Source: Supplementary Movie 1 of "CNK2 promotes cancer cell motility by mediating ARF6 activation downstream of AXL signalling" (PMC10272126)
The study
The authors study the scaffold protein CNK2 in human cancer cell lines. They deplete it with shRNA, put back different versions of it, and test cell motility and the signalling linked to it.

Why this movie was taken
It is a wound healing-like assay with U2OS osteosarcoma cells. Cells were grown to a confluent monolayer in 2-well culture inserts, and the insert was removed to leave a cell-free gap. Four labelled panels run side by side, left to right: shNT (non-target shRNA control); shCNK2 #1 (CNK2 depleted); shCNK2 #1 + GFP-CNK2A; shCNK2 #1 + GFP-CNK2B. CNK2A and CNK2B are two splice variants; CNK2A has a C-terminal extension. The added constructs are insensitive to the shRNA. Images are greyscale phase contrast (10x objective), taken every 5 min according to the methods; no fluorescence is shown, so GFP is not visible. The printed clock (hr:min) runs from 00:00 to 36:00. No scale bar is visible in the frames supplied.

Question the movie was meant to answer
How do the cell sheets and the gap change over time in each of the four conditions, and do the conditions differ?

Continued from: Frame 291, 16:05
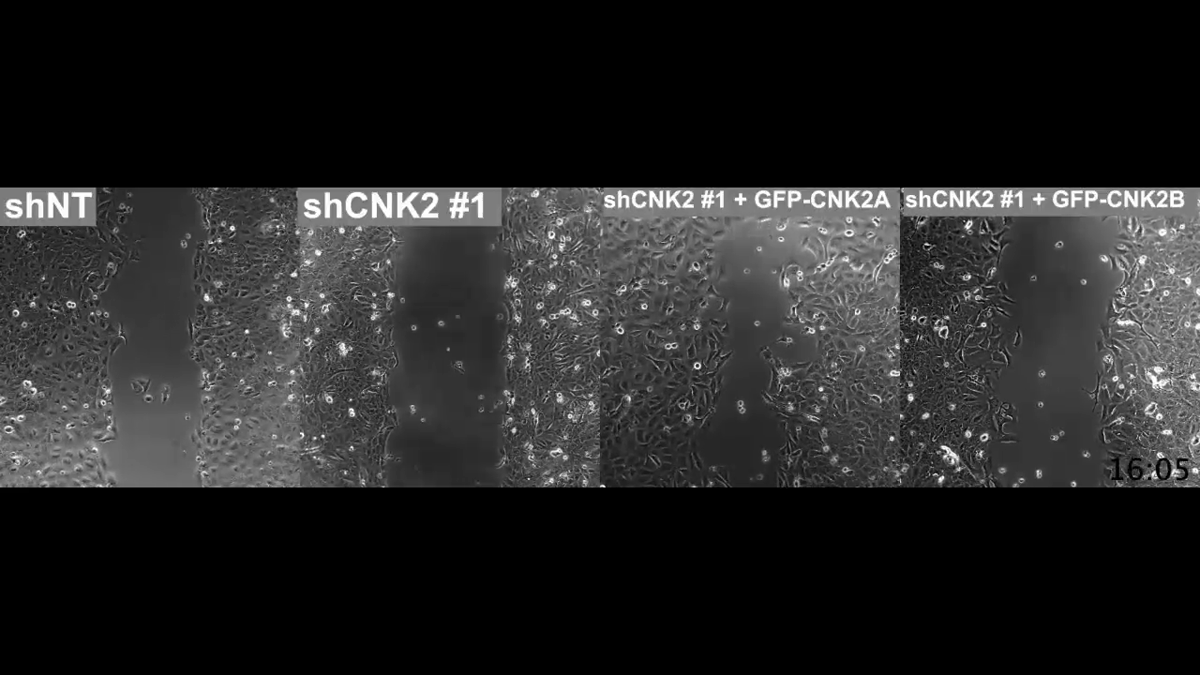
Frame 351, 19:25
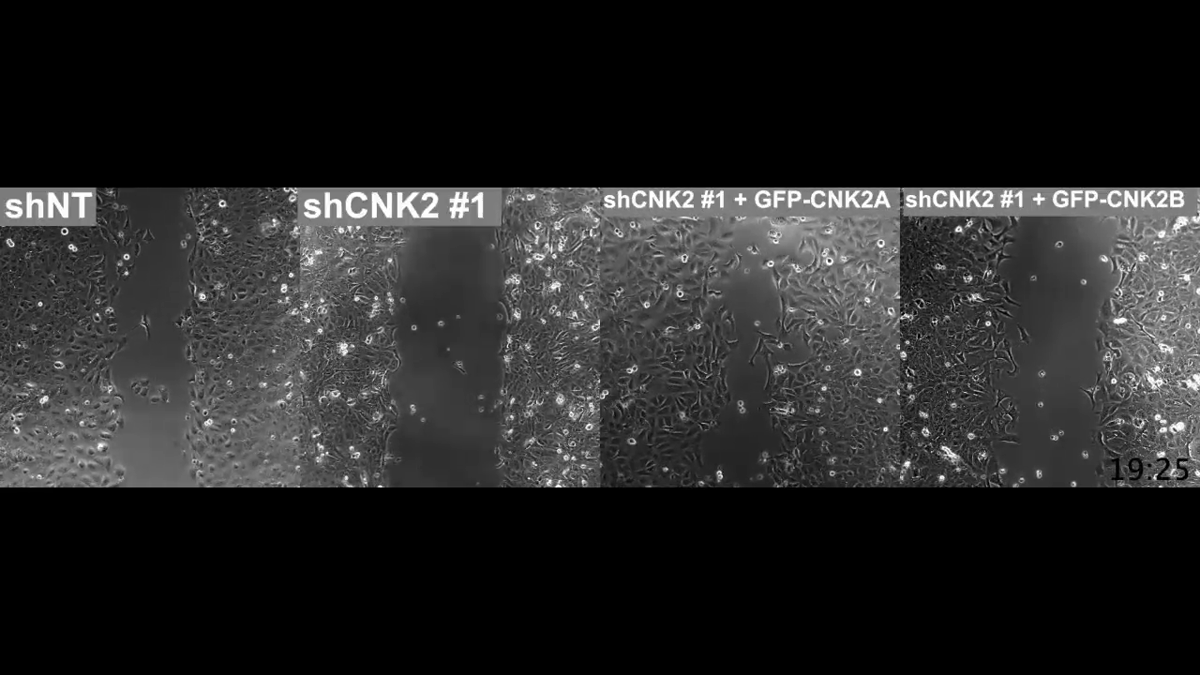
The CNK2-containing cells keep crawling, while the depleted fronts only creep: their gap is now about a sixth narrower than at the start. The control gap narrows by roughly another quarter and the CNK2B gap by about a tenth. A slim control cell leaves one front and by 18:20 stands alone in the gap, so control migration is no longer purely cohesive. Both fronts also approach the settled island, which closure will probably absorb.

In the CNK2A gap, cells move into the formerly wide upper end and nearly bridge it, while elongated cells extend into the middle from one side. Closure is therefore patchy, as expected if loosely coordinated cells crawl wherever space remains.

The close-up shows dividing cells in both neighbouring sheets. Several control cells round, pair within about 35 minutes and flatten by 70; depleted cells also pair and spread. This supports a motility defect rather than cell-cycle arrest. One bright clump on the depleted sheet neither divides nor flattens, so it is probably dead or loosely attached cells.

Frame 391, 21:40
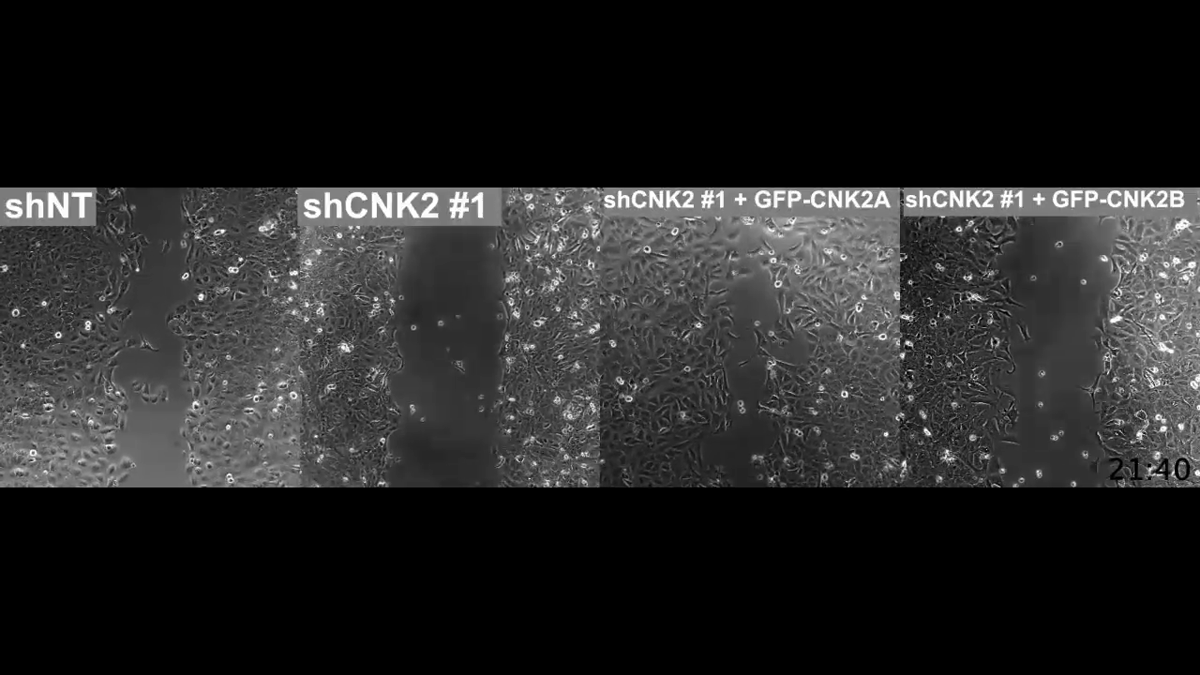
The control sheets are close to their first contact. Between them, the slim cell that had left the front crawls several tens of micrometres, mostly along the gap rather than across it. One sheet sends a curved lobe of elongated cells out to it while the opposite sheet bulges into the gap, so little open space remains there. The rest of that gap narrows less, by perhaps a sixth, and the settled island is almost reached from one side. Closure is therefore led by local groups, probably where a few strongly polarised border cells pull ahead.

CNK2A cells nearly span the middle of their gap, which separates shrinking pockets, but their advance is slower than earlier, perhaps because crowding restores contact restraint. CNK2B cells creep forward by 5–10%, with some slender cells pointing outward. The depleted fronts move too little to measure over this interval.

In the close-up, a control cell rounded at 20:30 is paired by 21:20 and flattening by 21:40. Paired depleted cells flatten between 19:40 and 20:10, again showing that division continues without closing the gap.

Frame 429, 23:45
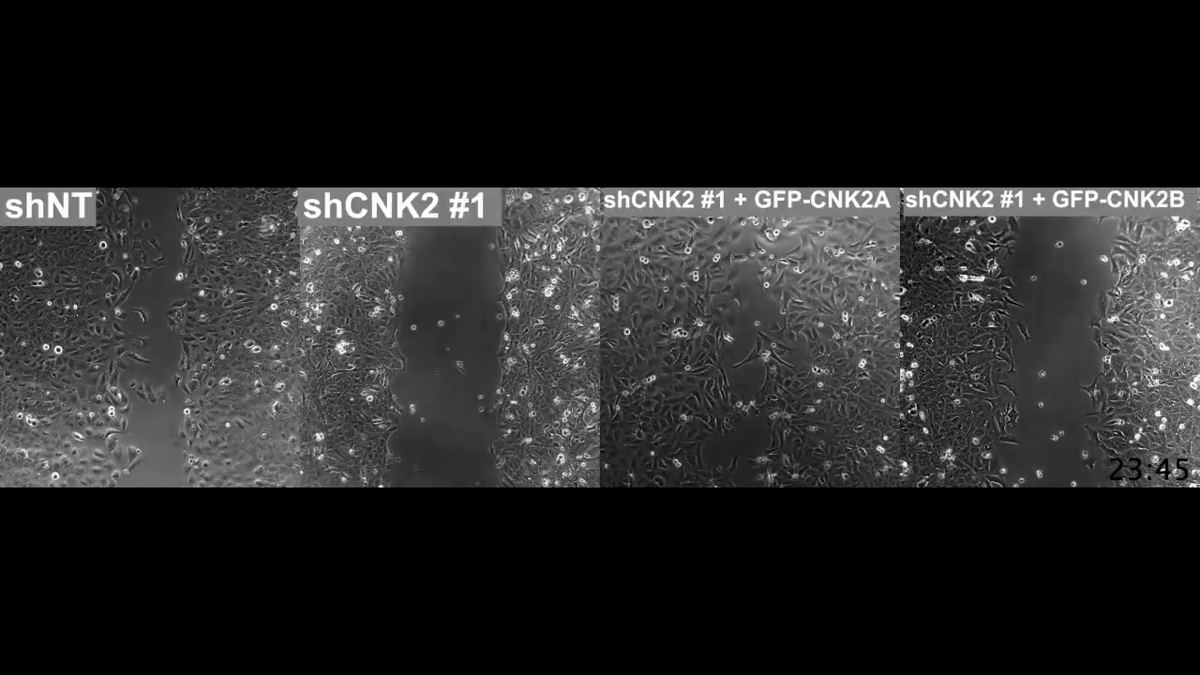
The control fronts keep closing on each other: their gap narrows by about another quarter, helped by slender cells that stand in the space between the sheets, although the contact that seemed imminent is not clearly made. In the CNK2A gap, long, branched cells now span the middle more fully and the remaining pockets shrink. CNK2B advances by about 5%, with slender border cells reaching outward, and the depleted fronts hardly change over these two hours.

Dividing cells are adding to the CNK2A sheet well behind its edge. In the close-up, several CNK2A cells lying near each other round up, become touching pairs within roughly 10–45 minutes and mostly flatten soon after. Clustered divisions may reflect related cells cycling in step, or chance. They show that restored CNK2A cells still proliferate after a day, but at this distance they probably do little to push the front.

Inside the CNK2B sheet, a very bright row of bodies appears by 23:25 and persists without flattening by 23:45. It could be rounded cells or a loose clump, so division cannot be claimed.

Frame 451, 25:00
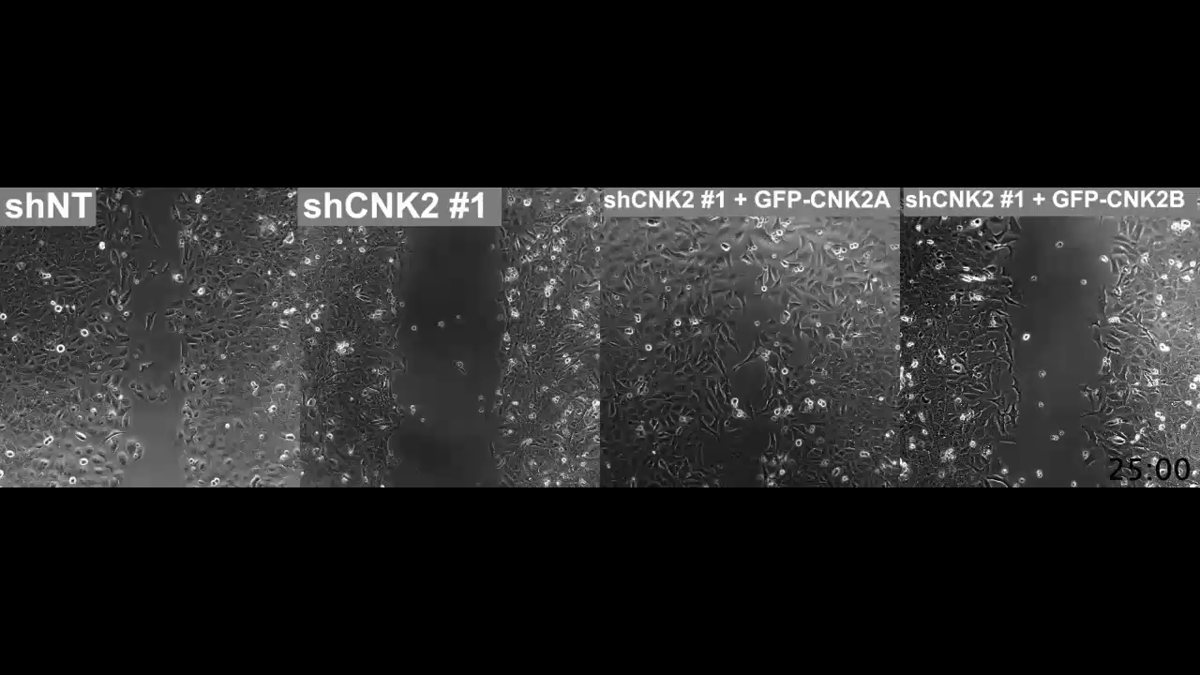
The CNK2-depleted sheet still does not migrate, although cells within it keep changing shape. In the close-up, its edge keeps nearly the same contour for 75 minutes, including the small corner that projects into the gap. Behind it, a bright rounded pair flattens or darkens by 24:10, and a nearby rounded cell also loses its brightness. These fit cells respreading after mitosis, though no full division is visible here. The large bright clump persists, strengthening the view that it is dead or loosely attached cells. A lobed body in the gap stays anchored with tapered ends, so attachment alone has not led to crawling.

The other sheets change modestly. Control cells continue to bridge the upper gap, but firm contact remains uncertain. In CNK2A, a cell beside the remaining middle pocket rounds by about 24:10 and stays bright, perhaps in mitosis. CNK2B advances little; by 25:00 a bright round body sits at its front, where a slender cell had been, possibly that cell rounding or a loose one arriving.

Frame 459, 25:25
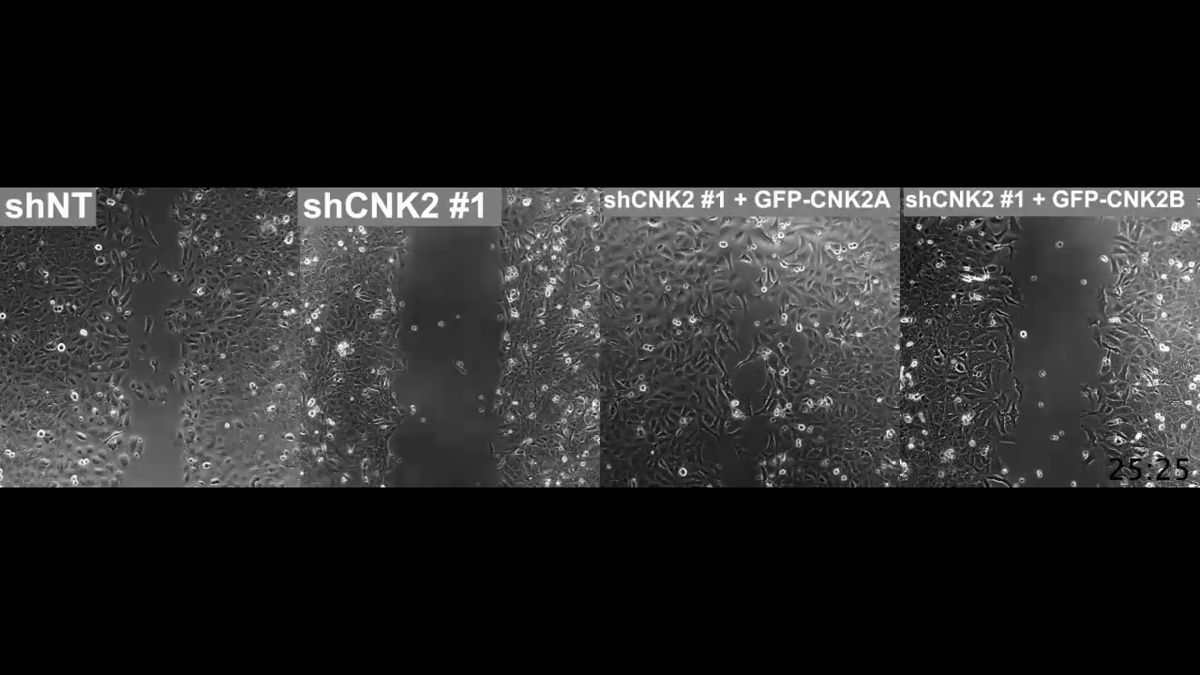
The CNK2-depleted cells remain in the same non-migrating state over these 25 minutes. In the close-up, border cells still lie along the edge, the small corner projects no farther, and the anchored, tapered cell in the gap keeps its place and shape. The brightening across this sheet is uneven illumination or compression, not cells spreading. Such stillness fits poor outward protrusion or traction, but the interval is too short to strengthen that case much. The large clump also persists unchanged.

The CNK2-containing fronts show no clear advance either, and the CNK2A pockets stay open. The bright round body at the CNK2B front remains nearly in place throughout, so it is probably attached rather than drifting. It stays single, leaving mitosis, death or a settled cell all possible. Well behind the control front, one rounded cell appears as two close bodies by 25:25, possibly a division, though neither has flattened yet.

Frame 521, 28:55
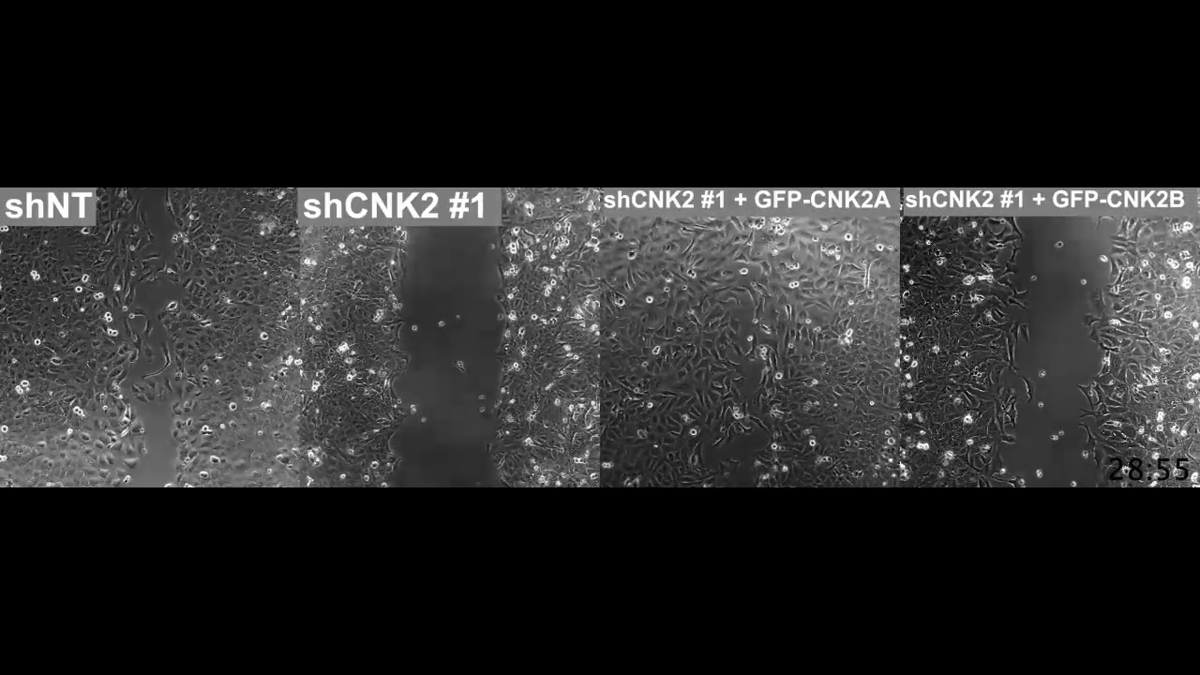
The control sheets are now joining. From about 27:45, long, curved border cells fill much of the strip between them, and by 28:55 cells span the gap around the former settled island, leaving an enclosed pocket above and an open stretch below. In CNK2A, cells occupy most of the former gap, leaving a reduced middle pocket and a broader lower one. CNK2B advances by about a seventh of its remaining gap, with slender cells bulging outward on both sides. The depleted fronts creep too, narrowing their gap by about 7%, so they are slow rather than fixed.

In the close-up, several control cells well behind the front divide within the same two hours. One is rounded at 26:40, paired at 27:05 and flattened by 27:45. In the neighbouring depleted sheet, an unusually large rounded cell present at 25:55 becomes lobed by 27:05 and only starts flattening near 28:55. This may be a slow or abnormal mitosis, perhaps of a polyploid cell, although death remains possible; one cell cannot link it to CNK2 loss.

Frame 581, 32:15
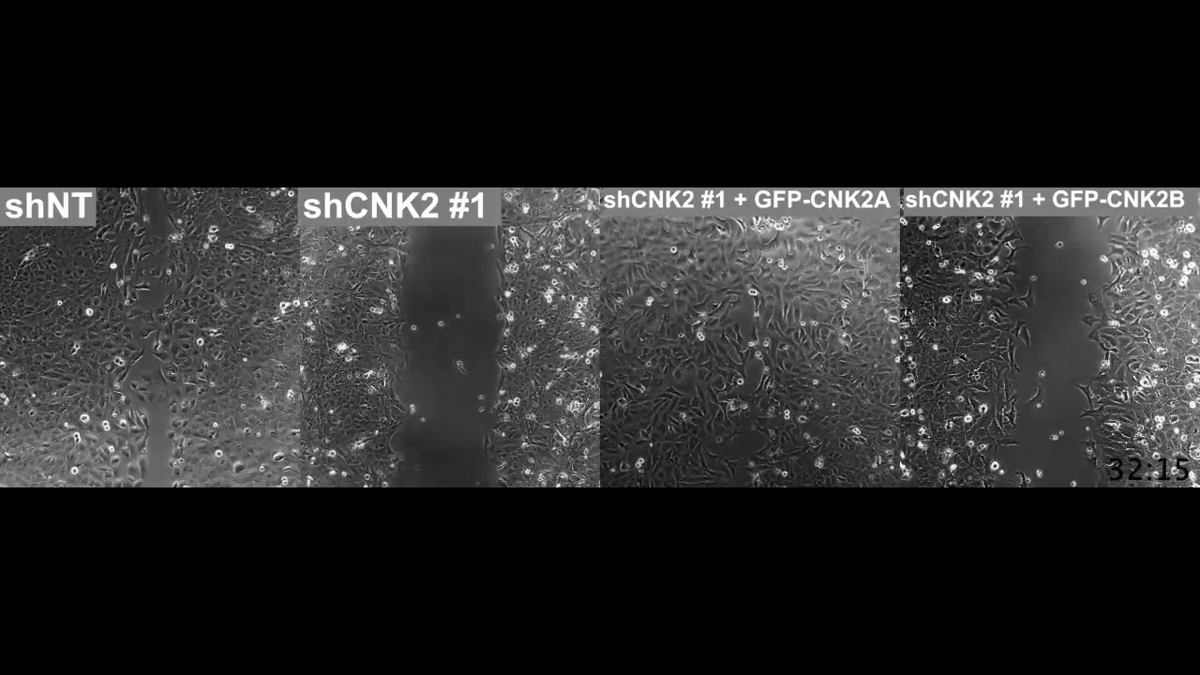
The control cells are sealing their gap from the places where the sheets have already met. Cells now span it between smaller pockets, and the open stretch below narrows by roughly a third. In CNK2A, a few spaces remain between elongated cells, the largest low in the former gap, so closure is not quite complete; crowding may be slowing the last infill. CNK2B advances little, and one slender cell has moved off its front into the gap, so its rescue looks partial at best. The depleted gap has narrowed by about a quarter since the start, mostly from one side, so these cells migrate very slowly rather than merely starting late.

In the close-up, two neighbouring CNK2A cells behind the front are touching pairs at 30:00 and flatten by 30:35; another rounds by 31:05, pairs by 31:40 and has largely flattened by 32:15. These are very probably divisions. A brighter CNK2A pair instead persists for over two hours, so it is more likely a dead or loose clump. Two CNK2B cells brighten and flatten again, but clear daughters are not resolved.

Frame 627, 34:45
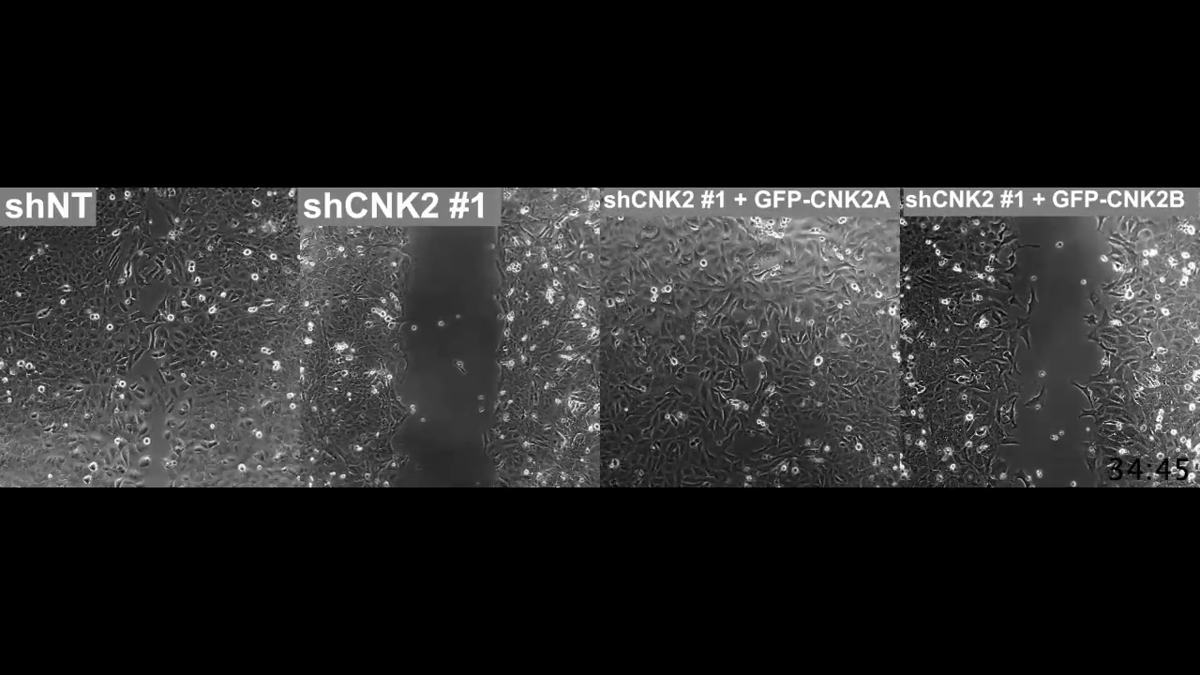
The CNK2A cells have nearly finished closing, but two small pockets, in the middle and lower parts of the former gap, still look open; each is only a few cell widths across and shrinks little. The control is nearly there too, with its remaining lower stretch narrowed by about 40% and the pockets above it shrinking slowly as cells from both sides squeeze in. The CNK2B fronts advance little, although individual slender or branched cells reach into the gap, so they may polarise without drawing the sheet along. The depleted fronts do not move measurably over this interval.

In the close-up, control divisions continue right up to the closing gap. One cell beside it is rounded at 33:30, paired at 33:55 and flattening by 34:20; another rounds by 33:05, pairs only by 34:20 and has flattened by 34:45. Rounded cells become more numerous after 33:55, perhaps a loosely synchronised group of mitoses or just chance. Daughters born this close can help fill the last space, but division alone cannot explain closure, since depleted cells divided while barely advancing.

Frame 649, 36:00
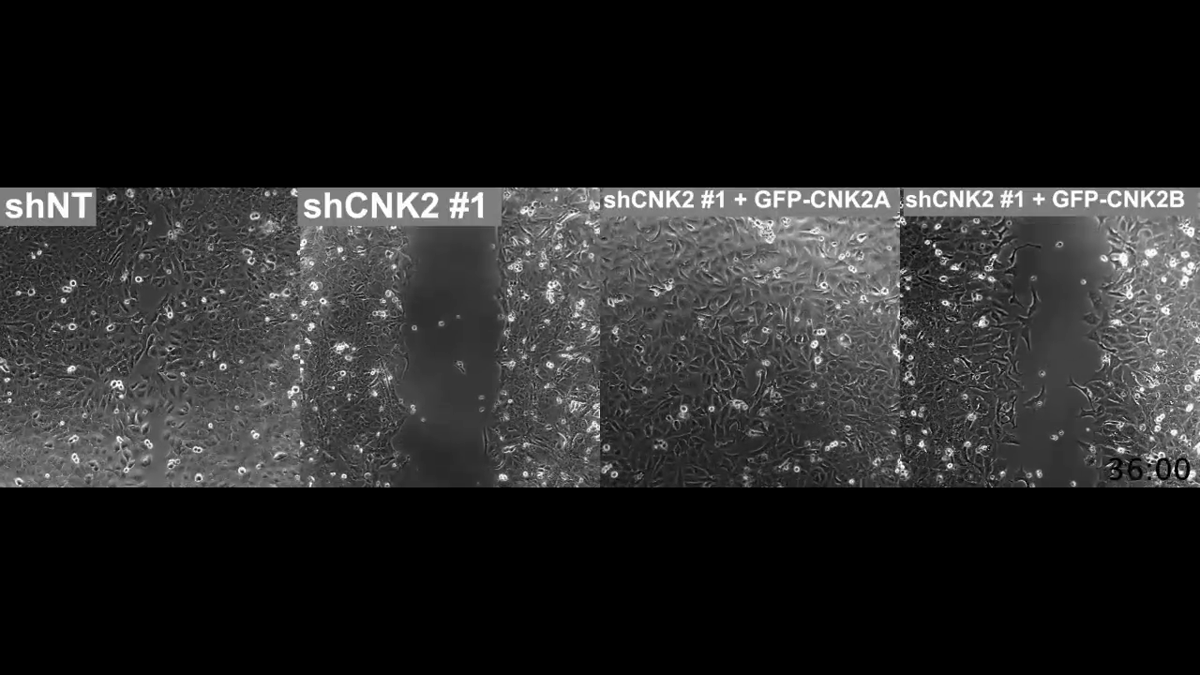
The movie ends with the CNK2A gap closed except for two small pockets, and the control nearly sealed, with a thin lower strip and small pockets remaining. CNK2B cells still send slender, branched border cells into a gap that is 40–50% as wide as at first. The depleted fronts have crept in, narrowing their gap by only about a quarter in 36 hours. CNK2 therefore appears to support productive advance, and the rescue by CNK2A argues against an off-target shRNA effect. The stronger CNK2A rescue suggests that its C-terminal extension matters for forward movement, although expression levels are unseen and the CNK2A sheet looked sparser.

In the close-up, control cells behind the front divide almost together. Three neighbouring rounded cells are pairs by 35:00, elongate or lose brightness by 35:15–35:35, and mostly flatten by 36:00; a fourth below does likewise. Another is rounded at 35:00, paired at 35:15 and flattening by 35:35. Proliferation thus continues as the control closes, but division in the barely advancing depleted sheet shows that it cannot substitute for migration.

